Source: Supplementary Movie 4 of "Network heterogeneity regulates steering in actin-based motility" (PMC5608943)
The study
The authors rebuild flat, lamellipodium-like branched actin networks ("LMs") from purified proteins, without cells. A laser prints micropatterns on a passivated (Silane-PEG) coverslip, and these are coated with GST-pWA, a nucleation-promoting factor that activates the Arp2/3 complex. They film network growth and compare it with a mathematical model.

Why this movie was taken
It compares nucleation bars of the same width (3 µm) but different lengths. From the text and the panel sizes, the three panels should be 15, 30 and 90 µm bars, left to right; they carry no labels. The mix contains 6 µM actin (5% Alexa-568 labelled), profilin, Arp2/3 complex and capping protein, in a thin chamber ("2D", 4.5 µm between glass and coverslip). Grey level is actin fluorescence. The printed clock runs from 0 to 60 min over 21 frames, so about 3 min apart; networks are already present at 0 min. No scale bar; the bar lengths give the scale.

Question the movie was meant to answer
How does a branched actin network grow over time from nucleation bars of different lengths?

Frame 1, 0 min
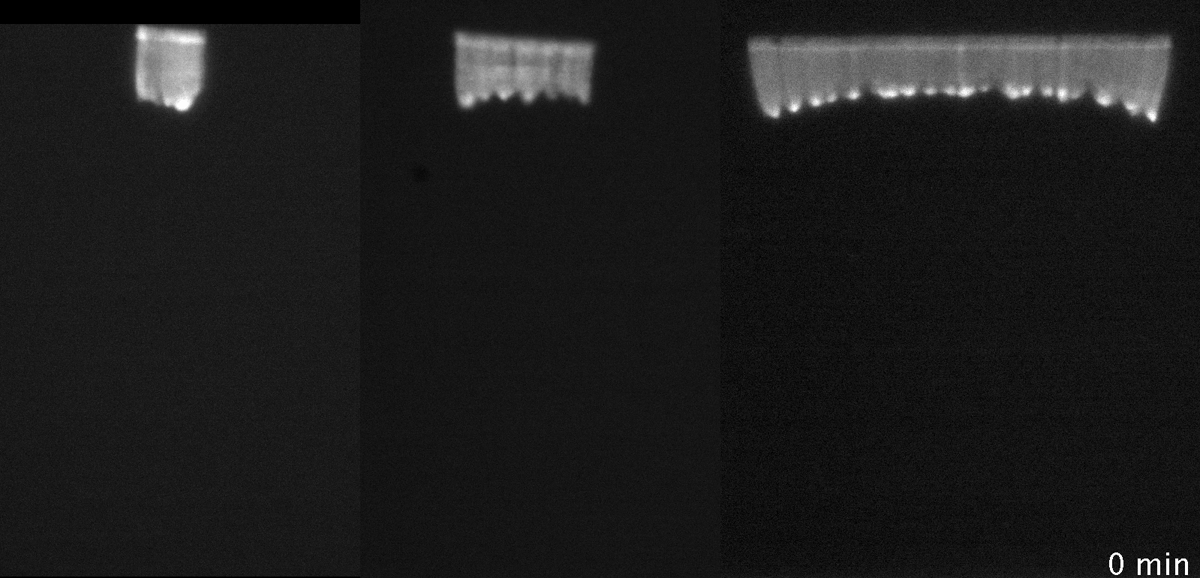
Each bar of GST-pWA recruits and activates Arp2/3 complex, which branches new filaments off existing ones. Profilin-bound actin feeds the barbed ends and suppresses spontaneous nucleation, while capping protein stops filaments soon after they form, keeping the mesh short and dense. In such systems, assembly occurs at the activator, so new network pushes older network away and the far edge is the oldest material. With bar width fixed, the experiment asks whether bar length alters growth, for example through competition for diffusing monomer in the thin chamber.

All three networks are already established, each extending from a bright band that marks the bar to an uneven far edge. That edge is studded with dense actin knobs, probably remnants of the first patchy nucleation, and faint streaks run from bar to edge, suggesting that local density differences carry through as the network is extruded. Scaled to the bars, the short network is about 16 µm long and the middle one about 14 µm. The 90 µm bar has produced about 11 µm at its centre but roughly 16 µm at its ends, and its sides lean slightly inward. Its centre has therefore grown more slowly, possibly because monomer is depleted there while the ends draw on a wider region; uneven activator density remains an alternative.

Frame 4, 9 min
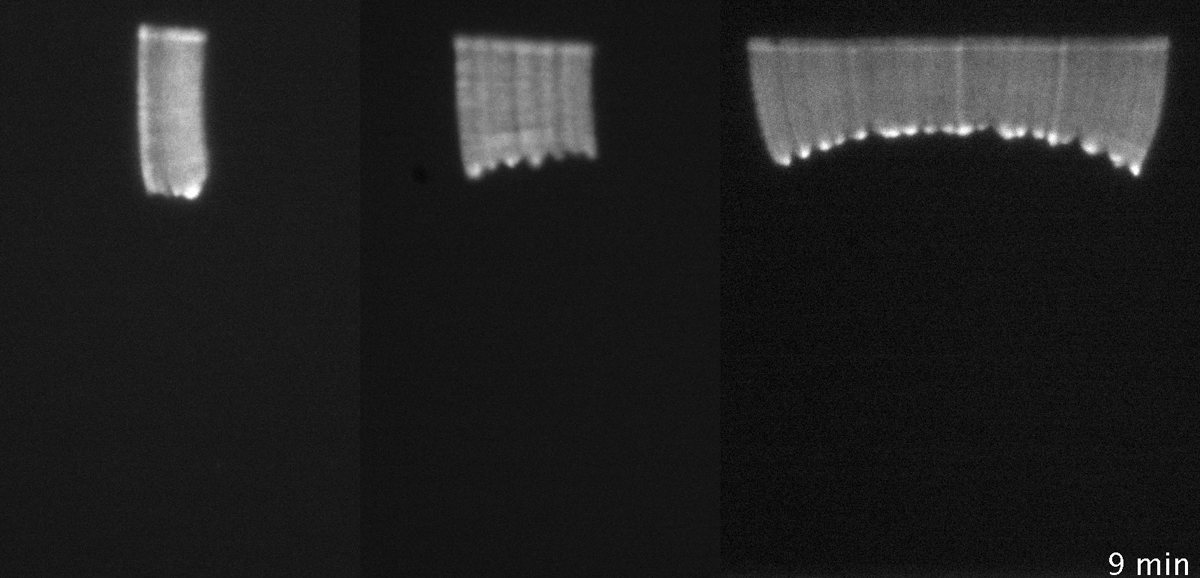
The networks keep assembling at the activator, and growth now clearly depends on bar length. Over 9 min, the short network gains about 19 µm (roughly 2 µm/min), the middle one 12–15 µm, and the long one about 8 µm at its centre and 10–11 µm at its ends, all at nearly steady rates. The same dense knobs ride outward in the same order while fairly uniform mesh and lengthening streaks fill in behind them, which supports insertion at the bar.

This ranking fits local monomer depletion: a longer bar consumes more actin, and diffusion along the thin chamber resupplies its middle least well. In this type of assay actin monomer is reported to be depleted next to the growing barbed ends, but denser networks also elongate faster (PMC6417862), so activator or network density could contribute; brightness may not be comparable between panels.

Because the mesh is one connected sheet, unequal extrusion probably bends it. The long network's faster ends curl inward, narrowing its far edge to about 75 µm. The middle and short networks also steer: each turns its far edge by about 7° toward its slower side, and in the middle sheet one side has gained about 3 µm more than the other.

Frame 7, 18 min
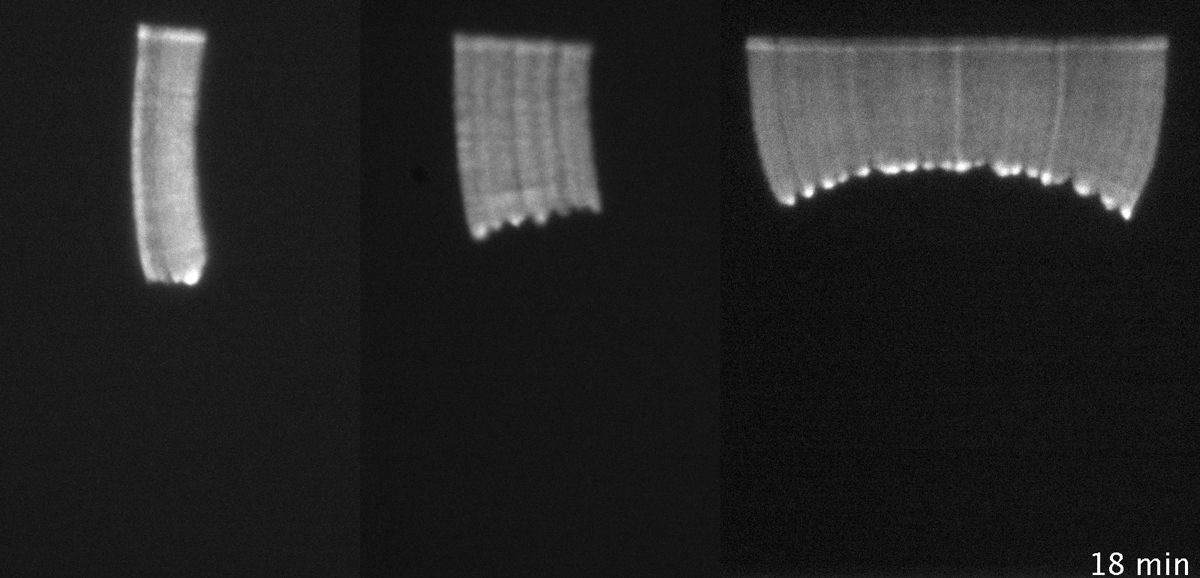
Assembly continues at all three bars and elongation is nearly steady. The short network adds another 19 µm (about 2.1 µm/min), the middle one 12–13 µm (about 1.4 µm/min, down slightly from 1.5) and the centre of the long network just under 8 µm (about 0.9 µm/min). The mesh itself, however, is changing: in every sheet the newest mesh is already dimmer than the older mesh farther out, by about 20% at the long bar's centre. So new network is probably being laid down more sparsely while its speed has hardly fallen, an early sign that supply at the bars is tightening.

The long network now extrudes more evenly, its ends gaining only 8.5–9.5 µm. Its concavity deepens by only about 1 µm and its far edge narrows only slightly, to about 72 µm, so much of the arch is a record of earlier uneven growth. The ends may be losing their supply advantage, or the connected mesh may be restraining them.

The short network has visibly bowed, its tip turning about 3° more, which implies slightly faster insertion along its outer, convex side. That side is not the brighter one, so higher actin density alone does not explain the bow; local drag or uneven monomer supply could.

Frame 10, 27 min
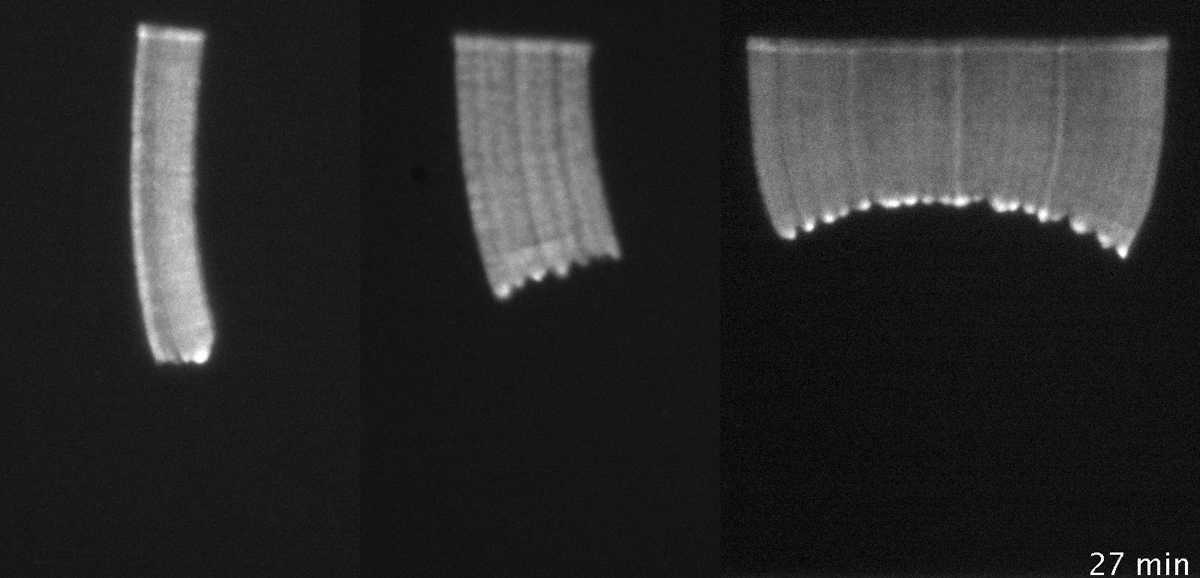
Insertion at the activator continues at all three bars and keeps its length ranking, but it has begun to slow. The short network gains about 17 µm (1.9 µm/min, down from 2.1), the middle one 11–13 µm (1.3 µm/min) and the long one 7.5–8 µm (about 0.8 µm/min). Mesh newly made at the long bar's centre is now about a quarter dimmer than mesh laid down near 9 min. Each slice keeps its brightness as it moves outward, so the difference was built in at the bar rather than caused by bleaching or uneven illumination. Slower, sparser assembly fits a falling local supply of actin or Arp2/3 complex.

The long network now extrudes almost uniformly, its centre and ends advancing within about 1 µm of each other. Its arch moves outward with little change in shape, and its sides leave the bar almost at right angles, supporting the idea that the curvature records earlier uneven growth. One end has lost its lead over the centre while the other keeps a small one; the reason is unclear.

The middle network steers again: one side advances about 13 µm and the other 10–11 µm, rotating its far edge by about 6° (after 3° in the previous interval) while the streaks bend with the sheet. In this assay a denser side can outgrow a sparser one and curve the connected sheet (PMC6417862), but local monomer supply could also differ.

The knobs persist at the far edges, so old network shows no visible disassembly.

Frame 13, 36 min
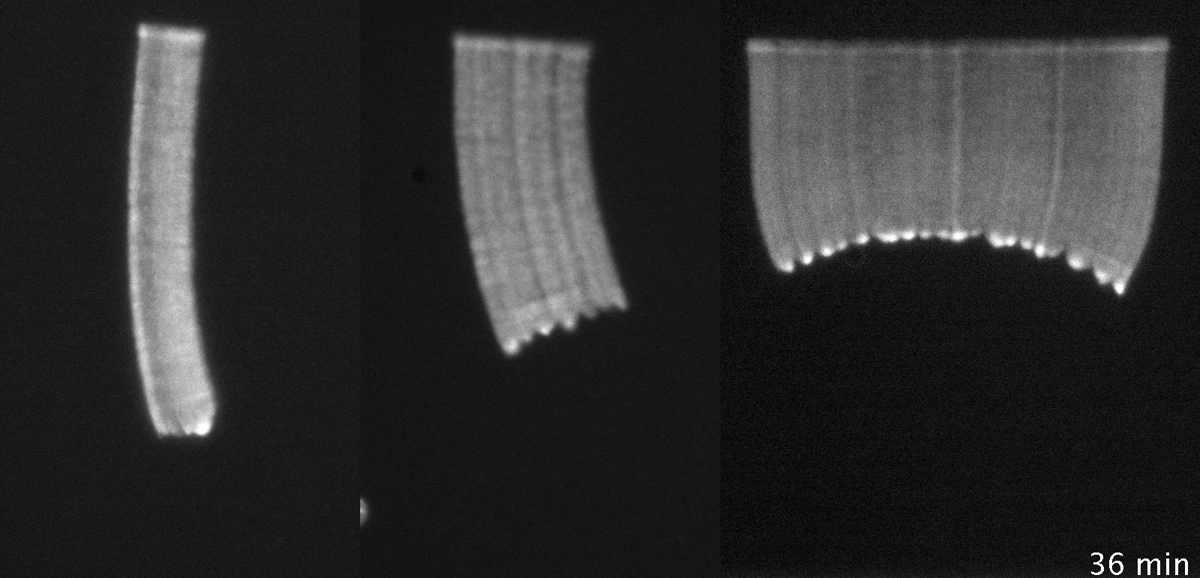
Assembly at the activator continues after more than half an hour but keeps slowing gradually at all three bars. The short network adds about 16 µm (1.7 µm/min), the middle one 11–12 µm (1.3 µm/min) and the long one about 7 µm at its centre (0.8 µm/min). Because the short bar, where competition should be least, slows along with the others, a general fall in available actin or Arp2/3 complex, or growing drag on the sheets, probably adds to local depletion.

The long network advances as a nearly rigid sheet: its knobs, arch and 72 µm far edge keep their shape. It is not quite even from side to side, though. One end gains about 7.5 µm and the other 6.4 µm, so the whole far edge is slowly tilting and now stands about 4° off the bar. The newest central mesh is about 30% dimmer than mesh laid down near 9 min, and the older slices have kept their brightness on the way out, which supports sparser assembly at the bar.

The middle network steers less than before. Its two sides differ by only 1–2 µm and its far edge rotates about 3°, so the insertion bias there apparently varies with time, which a fixed activator pattern alone would not readily explain.

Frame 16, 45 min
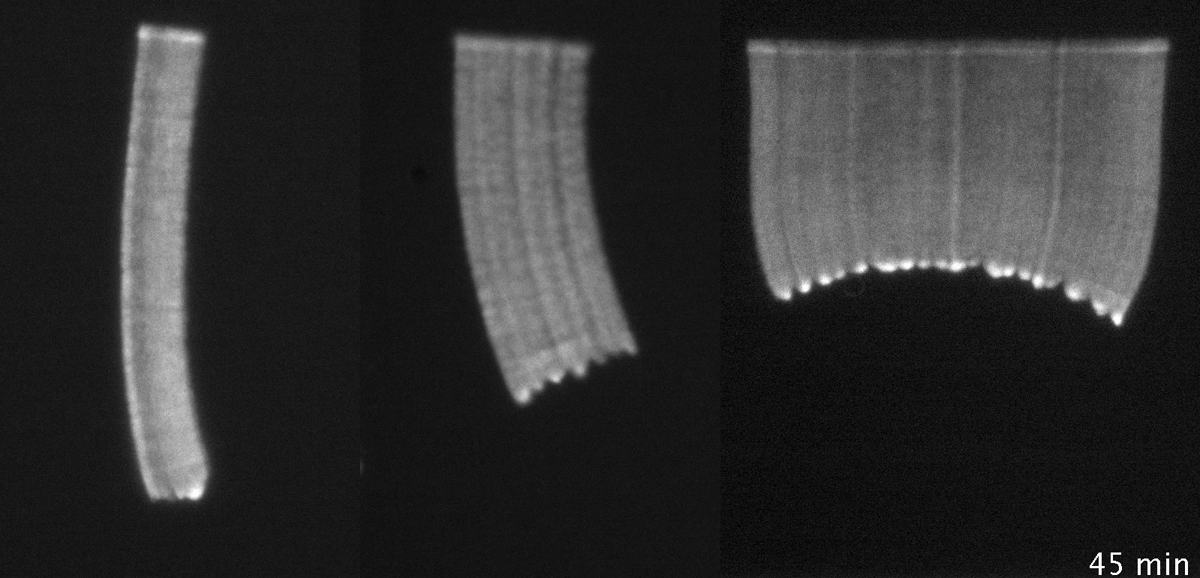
Assembly at the activator slows further on all three bars. The short network adds about 14 µm (1.5 µm/min, down from 1.7), the middle one 10–11 µm (1.2 µm/min) and the long one 6–7 µm (0.7 µm/min). A drop of roughly 10% in every panel points to a shared cause, such as shrinking pools of actin or of Arp2/3 complex, or drag on the longer sheets. The length ranking persists, consistent with local depletion on top of the general decline.

The short network now inserts evenly: its far edge advances at right angles to its slightly tilted bar without rotating, so its bow is inherited from earlier growth. Faint crosswise marks in its mesh stay a fixed distance from the tip, showing that older network neither stretches nor grows.

The middle network turns only about 2° more. Dimmer mesh near the long bar's centre extends farther outward as newer, sparser network replaces it at the bar.

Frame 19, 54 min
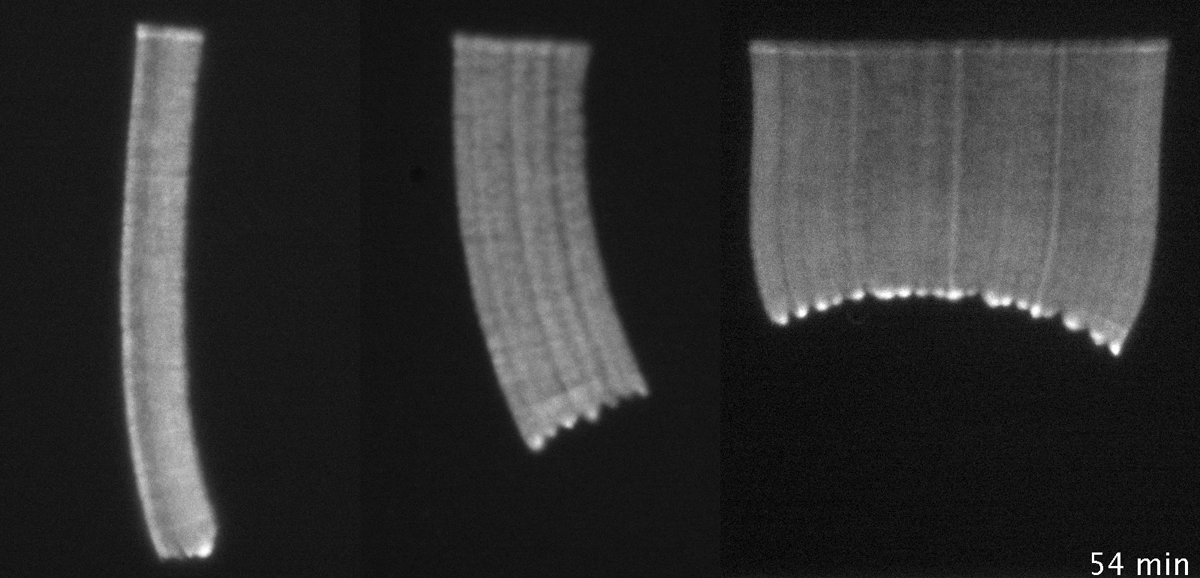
Insertion at the activator continues, a little slower again on the short and long bars. The short network adds about 12.5 µm (1.4 µm/min), the middle one 9.5–11 µm (1.1 µm/min) and the long one 5–6 µm (just over 0.6 µm/min). The decline is gradual and its cause remains open.

Per minute, the bar six times longer extrudes slightly less than three times as much sheet area as the short bar, about the same ratio as in the first minutes. That sublinear yield is expected if each bar's diffusion field limits actin supply, although unequal mesh density could alter the comparison.

The middle sheet turns a net 3°, but its free end swings sideways by about 5 µm at 48 min and partly returns while its length increases steadily. Growth cannot easily reverse, so the sheet is probably flexing at its attachment under slight flow or stored strain. The short sheet's tip also shifts about 2 µm the same way. Some of the steering of these sheets may therefore be passive rather than unequal insertion. The long sheet, held along a much wider base, does not sway; its far edge only keeps tilting, to about 5°, as one end extrudes about 1 µm more than the other.

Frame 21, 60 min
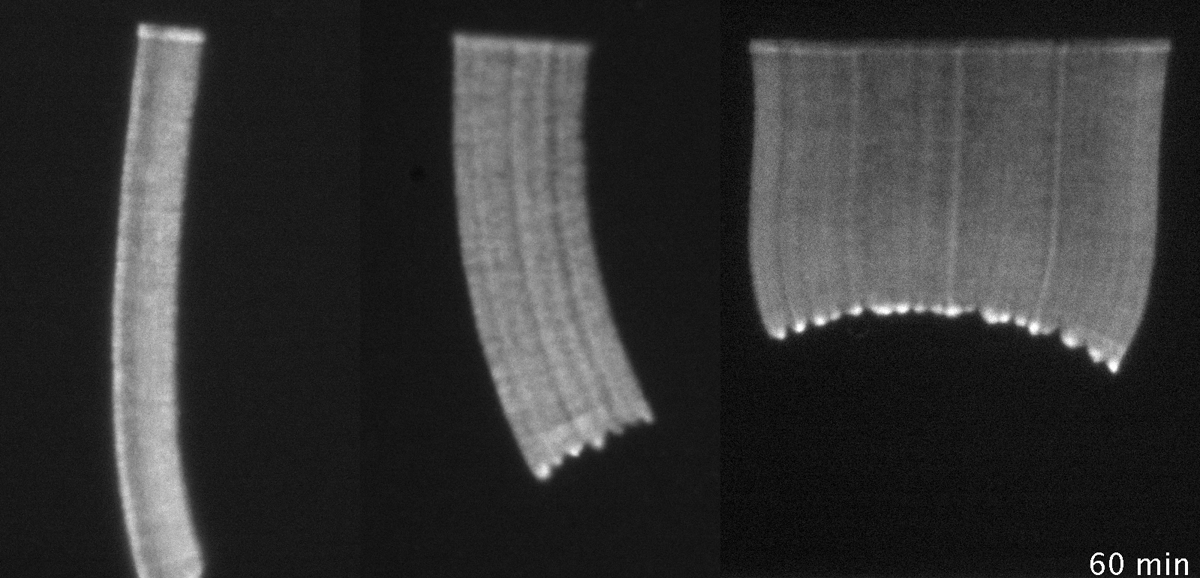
Assembly at the activator continues to the end, and shorter bars still extrude faster. Over these 6 min the middle network adds 6–6.5 µm (just over 1 µm/min) and the long one 3–4 µm (about 0.6 µm/min). The short network's tip leaves the field, but its visible mesh advances about 8 µm (1.3 µm/min). All three rates are now roughly a third below their starting values, which supports a general decline superimposed on local competition for monomer. The movie cannot separate falling actin or Arp2/3 from drag.

After an hour the sheets measure roughly 120 (tip out of view), 89 and 57 µm at mid-width, so longer bars make shorter networks. Mesh leaving the long bar's centre is about 40% dimmer than its oldest mesh, against roughly 30% at its ends and 20–30% in the two narrower sheets. Assembly has therefore become both slower and sparser everywhere, most of all where resupply by diffusion should be poorest.

The short sheet shifts a few micrometres toward its convex side, more than growth at right angles to its tilted bar predicts. This undoes its recent sideways shift, so the slender sheet is probably pivoting passively. The middle sheet's further turn, about 1°, is within error.

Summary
Surface-bound pWA activates Arp2/3 complex, which branches new filaments at the bar; capping protein keeps them short. Each sheet grows by insertion at the bar, pushing older mesh outward. The dense knobs stay at the far edge in the same order throughout, crosswise marks keep their distance from the tip, and streaks lengthen behind them.

At 0 min the networks are about 10–16 µm long and the long one is already arched. Growth is fastest at the start and declines gradually: little to 18 min, clearly by 27 min, and by 60 min all rates are roughly a third lower. New mesh also becomes dimmer than old mesh in every sheet. Falling actin or Arp2/3 could cause both; rising drag could add to the slowing.

The long sheet's ends lead early, but by 27 min it advances almost evenly, carrying its arch outward while its far edge slowly tilts to about 6°. The middle sheet turns about 25° in all, mostly before 36 min, in uneven steps; the short one bows. Old mesh shows no obvious shrinkage or loss. At 60 min mid-width lengths are about 57 µm (long) and 89 µm (middle); the short sheet is about 120 µm, estimated because its tip is out of view.

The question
Networks grow continuously from the bar, and longer bars make slower-growing, shorter networks. From 0 to 18 min the short, middle and long-centre networks advance about 2.1, 1.4 and 0.9 µm/min; at 54–60 min they still advance about 1.3, 1.0 and 0.6 µm/min. Length also changes shape: the longest bar makes a wide, arched sheet.

The movie answers this clearly for these three networks, but only partly as a general rule, because it shows one example per length and the bar lengths are inferred. It does not establish the cause. Local monomer depletion, reported for this type of assay (PMC6417862), fits the ranking, the slow early centre at 0–18 min and the sparser mesh laid down there later. Free monomer is not visible, and activator or mesh density could contribute, since denser networks grow faster in this assay (PMC6417862).

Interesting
First, the long bar's ends outpace its centre clearly only early; later one end loses its lead and the other keeps a small one. Depletion may have spread to the ends, or the connected mesh may force even advance. The change is clear, the cause uncertain. Imaging labelled monomer around the bar, or cutting the sheet lengthwise with a laser, would separate these.

Second, newly made mesh dims progressively, already by 18 min. By 60 min it is about 40% dimmer than old mesh at the long bar's centre, but only 20–30% dimmer in the narrower sheets. Each slice keeps its brightness as it travels outward, which argues against bleaching or uneven illumination and for sparser assembly. I am fairly confident of the sparser mesh, less of whether actin or Arp2/3 runs short. Labelled Arp2/3, electron microscopy of filament density, or adding fresh actin or Arp2/3 during growth would test it.

Third, the main streaks keep their positions along the bars for an hour, although the middle sheet's turning varies and its free end swings about 5 µm at 48 min and partly returns. Fixed local activator density probably sets the streaks, while passive flexing may add to steering. The short sheet's outer side is not its brighter one, so density alone does not explain its bow. I am fairly confident about the streaks, less about the steering. Fluorescent pWA with tracer beads for flow, or bars printed with known density steps, would test both.

